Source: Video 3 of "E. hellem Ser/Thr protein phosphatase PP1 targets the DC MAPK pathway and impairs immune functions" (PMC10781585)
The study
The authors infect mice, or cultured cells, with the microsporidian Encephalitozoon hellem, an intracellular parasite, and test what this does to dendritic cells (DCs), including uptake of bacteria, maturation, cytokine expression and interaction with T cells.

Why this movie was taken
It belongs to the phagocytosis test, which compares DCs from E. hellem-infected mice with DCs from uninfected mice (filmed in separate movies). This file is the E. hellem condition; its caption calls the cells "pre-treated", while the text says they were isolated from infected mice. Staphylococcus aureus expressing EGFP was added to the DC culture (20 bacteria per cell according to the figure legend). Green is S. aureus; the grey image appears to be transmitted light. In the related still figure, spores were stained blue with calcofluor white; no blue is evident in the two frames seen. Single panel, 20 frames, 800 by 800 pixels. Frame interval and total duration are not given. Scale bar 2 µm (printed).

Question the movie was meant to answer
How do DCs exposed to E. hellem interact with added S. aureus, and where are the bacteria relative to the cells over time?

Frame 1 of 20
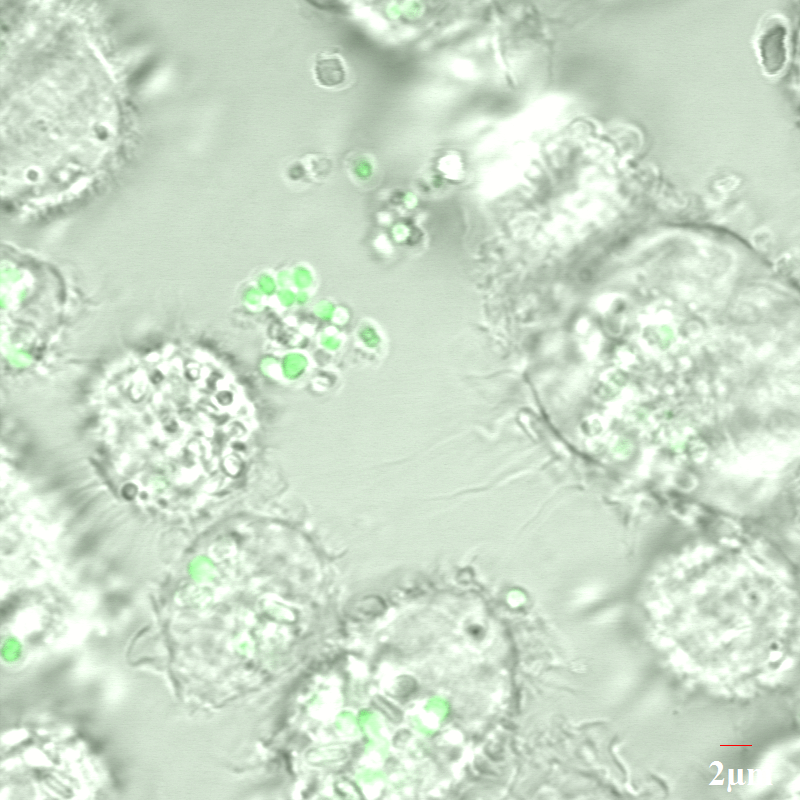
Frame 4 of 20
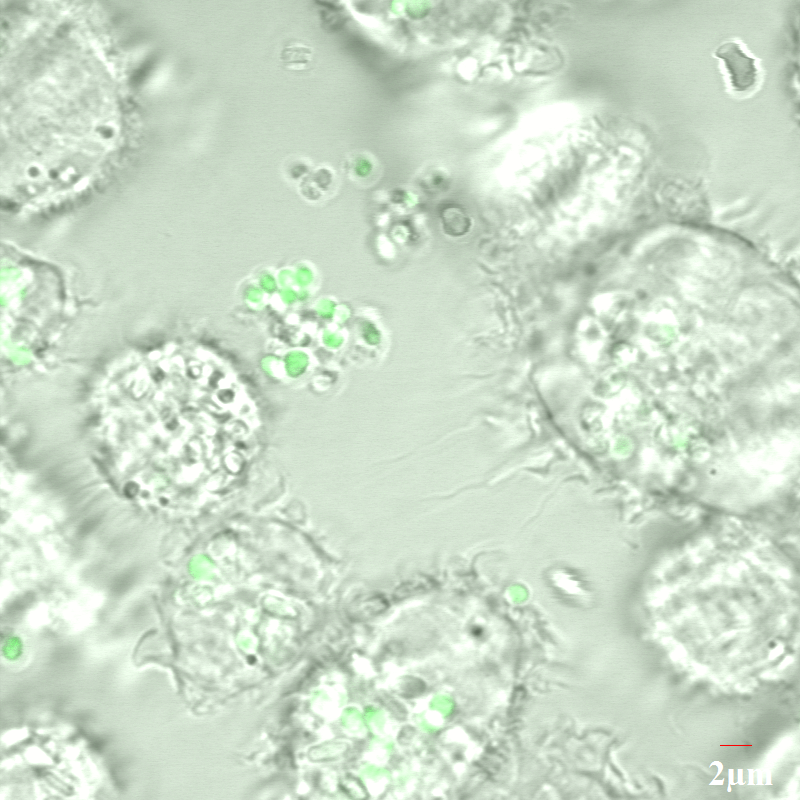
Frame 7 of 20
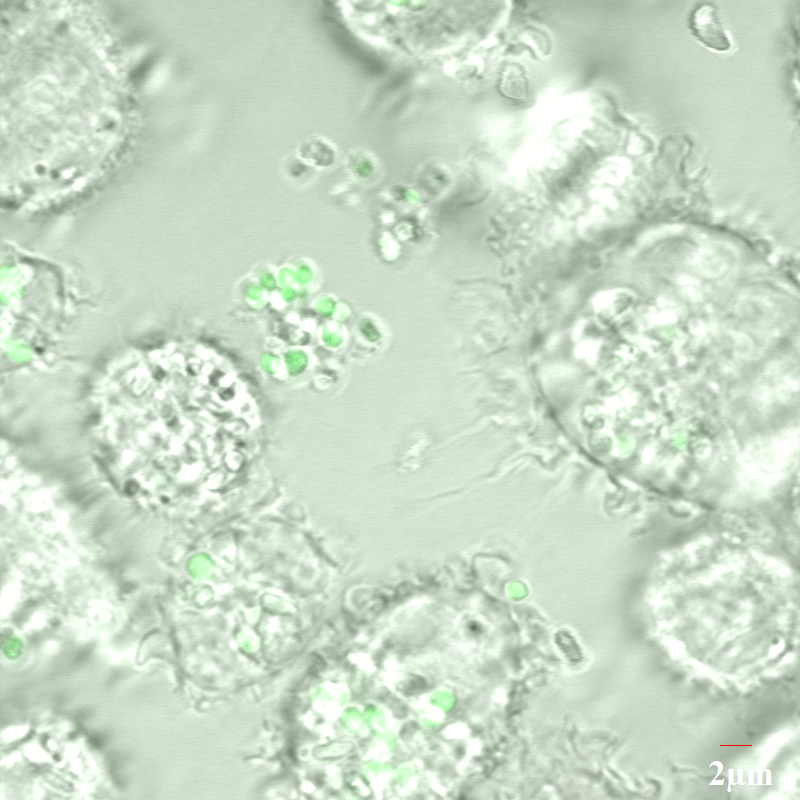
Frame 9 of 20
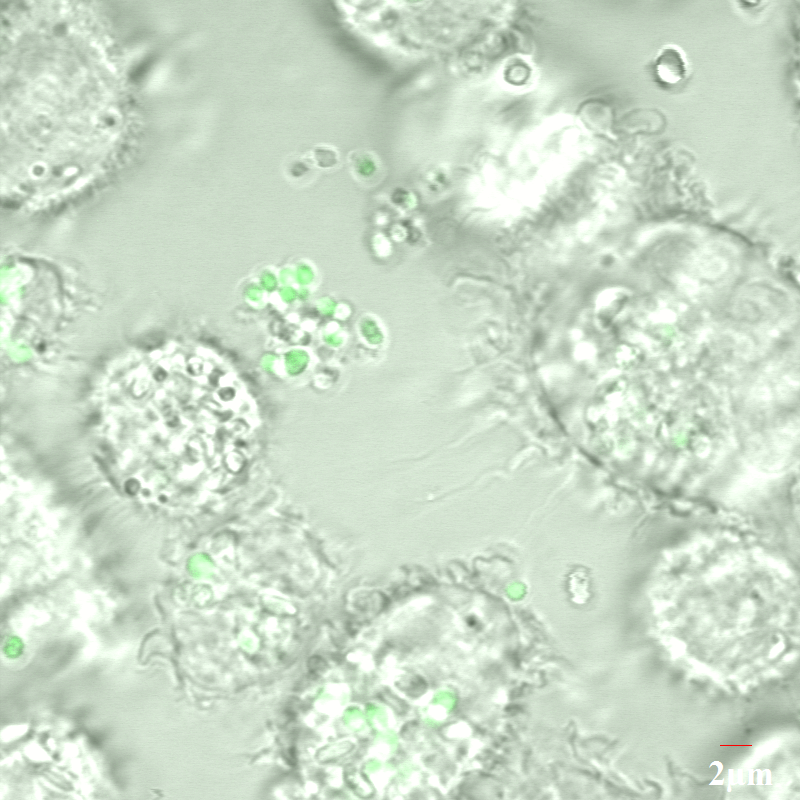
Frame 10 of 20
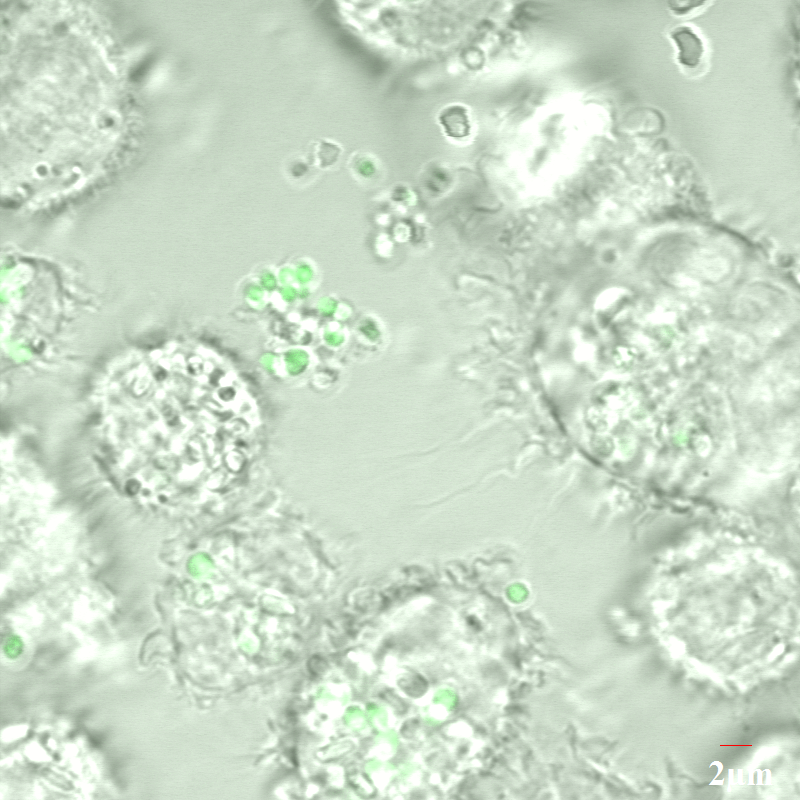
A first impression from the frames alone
Tumbling body could act as a clock: the whole movie may last only minutes. Seen: what looks like one unlabelled body, roughly 2-3 µm long, is present in nearly every frame and moves about 2-3 µm per frame without clear net flow (rough reading from the contact sheets; identity is uncertain around frames 12-14). Established: a sphere near 1 µm radius in warm medium diffuses at roughly 0.2-0.3 µm² per second. Inference: if the motion is Brownian, the interval is of the order of seconds to tens of seconds and the movie covers minutes. Phagosome closure itself commonly takes minutes, so the lack of a completed engulfment could reflect a short window rather than poor uptake. It would also make the ruffle turnover fast. Flow, surface drag or tethering would change the estimate.

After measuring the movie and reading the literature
Drifting specks suggest the movie lasts only minutes
Two of two small unlabelled bodies tracked between the cells wander like confined diffusing particles, so this undated movie most likely has about 5-50 seconds between frames and lasts roughly 2-16 minutes, although intervals of a few minutes cannot be excluded if look-alike bodies swap places.

How long do we watch these dendritic cells? If only for minutes, seeing few bacteria swallowed says little about uptake. No metadata were available, so the answer rests on an assumed diffusion rate.

Free oval bodies lie between the cells, with at least one in the upper-right gap in 20 of 20 frames. It is not always the only one: a second enters in frames 9-13 and 17-19, so identity is uncertain. I tracked this body and one in the lower gap. After drift removal both wander with almost no net travel, with median steps of 2.0 and 3.0 µm. Both spread more slowly than free diffusion, as confinement or a limited field would cause, so a plain fit is too short.

Single frames give a second clue. Free bodies have outlines jagged from row to row, as if they moved while scanned. The jitter exceeds 0.1 px² in 13 of 14 free-body measurements but in 27 of 120 from stationary objects; one bright stuck bacterium exceeded it half the time. Assuming thermal motion, it implies 1-3 ms per line and at least 6-24 s between frames. That it is thermal is inferred.

Confined-diffusion simulations give median intervals of 10-24 s across both bodies and all linkings, with 95% ranges reaching 38-191 s. The test that went against me is swapping: relinking frames 17-18 removes most of the upper body's persistence, and look-alike bodies replacing each other could give the remaining pattern at 2-5 min, though the gap would often be empty. I therefore put 70% on under one minute per frame and narrow the claim to this movie. In the control movie bacteria wander comparably, but row jitter there was inconclusive.

The biological inference is only partly supported. Fc-receptor cups in macrophages close in 2-3 min, and sinking uptake can be slow, so 2-16 min is short but long enough to contain an engulfment. One green bacterium sits at a lower cell's margin throughout without visible uptake. In the two control regions viewed I saw no clear completed uptake of a free bacterium, and bacteria were already on or in cells at frame 1; I did not count events. This does not contradict the authors' still comparison. Fast ruffling, with texture correlation falling to 0.57 in one frame, fits but does not prove a short interval.

The paper gives no interval, nor do Fig 2A, Fig S1 or the review file. The physics is ordinary; this is a caution about one movie, and original metadata would settle it.

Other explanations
1. Interval of one to several minutes with look-alike bodies replacing one another. For: several similar bodies present. In a swap model with 4-12 bodies, a window occupied in all frames with A's ratio (<=0.39) occurs in 9-23% of runs at 60 s, 0-15% at 120 s, 0-5% at 300 s; the relinked ratio (<=0.61) in 14-66% at 120 s and 27-51% at 300 s where runs filled the window. Against: these windows are often empty (at 300 s, 0, 22 and 100 of 300 runs stayed filled), and at 15 s the low ratio is commoner (58-64%). About 20%.
2. Flow or stage drift. Against: mean step near zero, drift at most about 5 px. Under 5%.
3. Tether or filament drag. For: subdiffusion. Against: no tether seen; bodies turn, defocus and roam. About 5%; would lengthen the interval.
4. Row jitter is noise. For: one bright control exceeds 0.1 px² in half its frames, and Video 1 controls scatter widely. Against: 13 of 14 versus 27 of 120. About 5%; frame-step evidence would remain.
5. Scale bar wrong. Round green blobs are 1.24 µm (n=7) here, 1.59 µm (n=35) in Video 1, large for S. aureus; would shorten the interval.

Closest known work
Nearest opened: PMC7948798 (passages): Fc-receptor phagocytic cups form in 2-3 min in mouse macrophages; 'sinking' uptake is slow in signalling mutants. Same: time scale of engulfment. Differs: macrophages with opsonised red cells; no movie dated from particle motion in the passages read.
PMC10781585 (opened): the source, without timing.
PMC13330375 (passages): live E. cuniculi spores with neutrophils, 6 h acquisition; no diffusion clock in those passages.
PMC4281647 (abstract opening only): raster-scan fluctuations measure protein Brownian motion with a known clock; here the clock is the unknown.
PMC13289718 (abstract opening only): corrects row-capture motion distortion.
Left as new: only the duration estimate for this one movie.

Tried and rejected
Free-diffusion MSD fit as a point estimate: rejected, tracks subdiffusive; lower bound only.
My earlier claim that 120 s is reproduced in 0.000 of runs: true only for A's default linking with a single body in a 7.6 µm box; weakened by relinking and swap tests.
Automatic tracking: picked up ruffles and cell edges, so positions were set by hand.
Mean row-jitter covariance: unstable on larger synthetic bodies, so medians used.
Row jitter in Video 1: no conclusion.
Ruffle clock: upper-ruffle correlation 0.57 after one frame against 0.92 for the bacterial cluster; no literature rate found, not used.
Identity as E. hellem spores: shape and B's size are compatible, but no label here; untested.
Uptake counts: not made in any movie; only selected crops viewed.

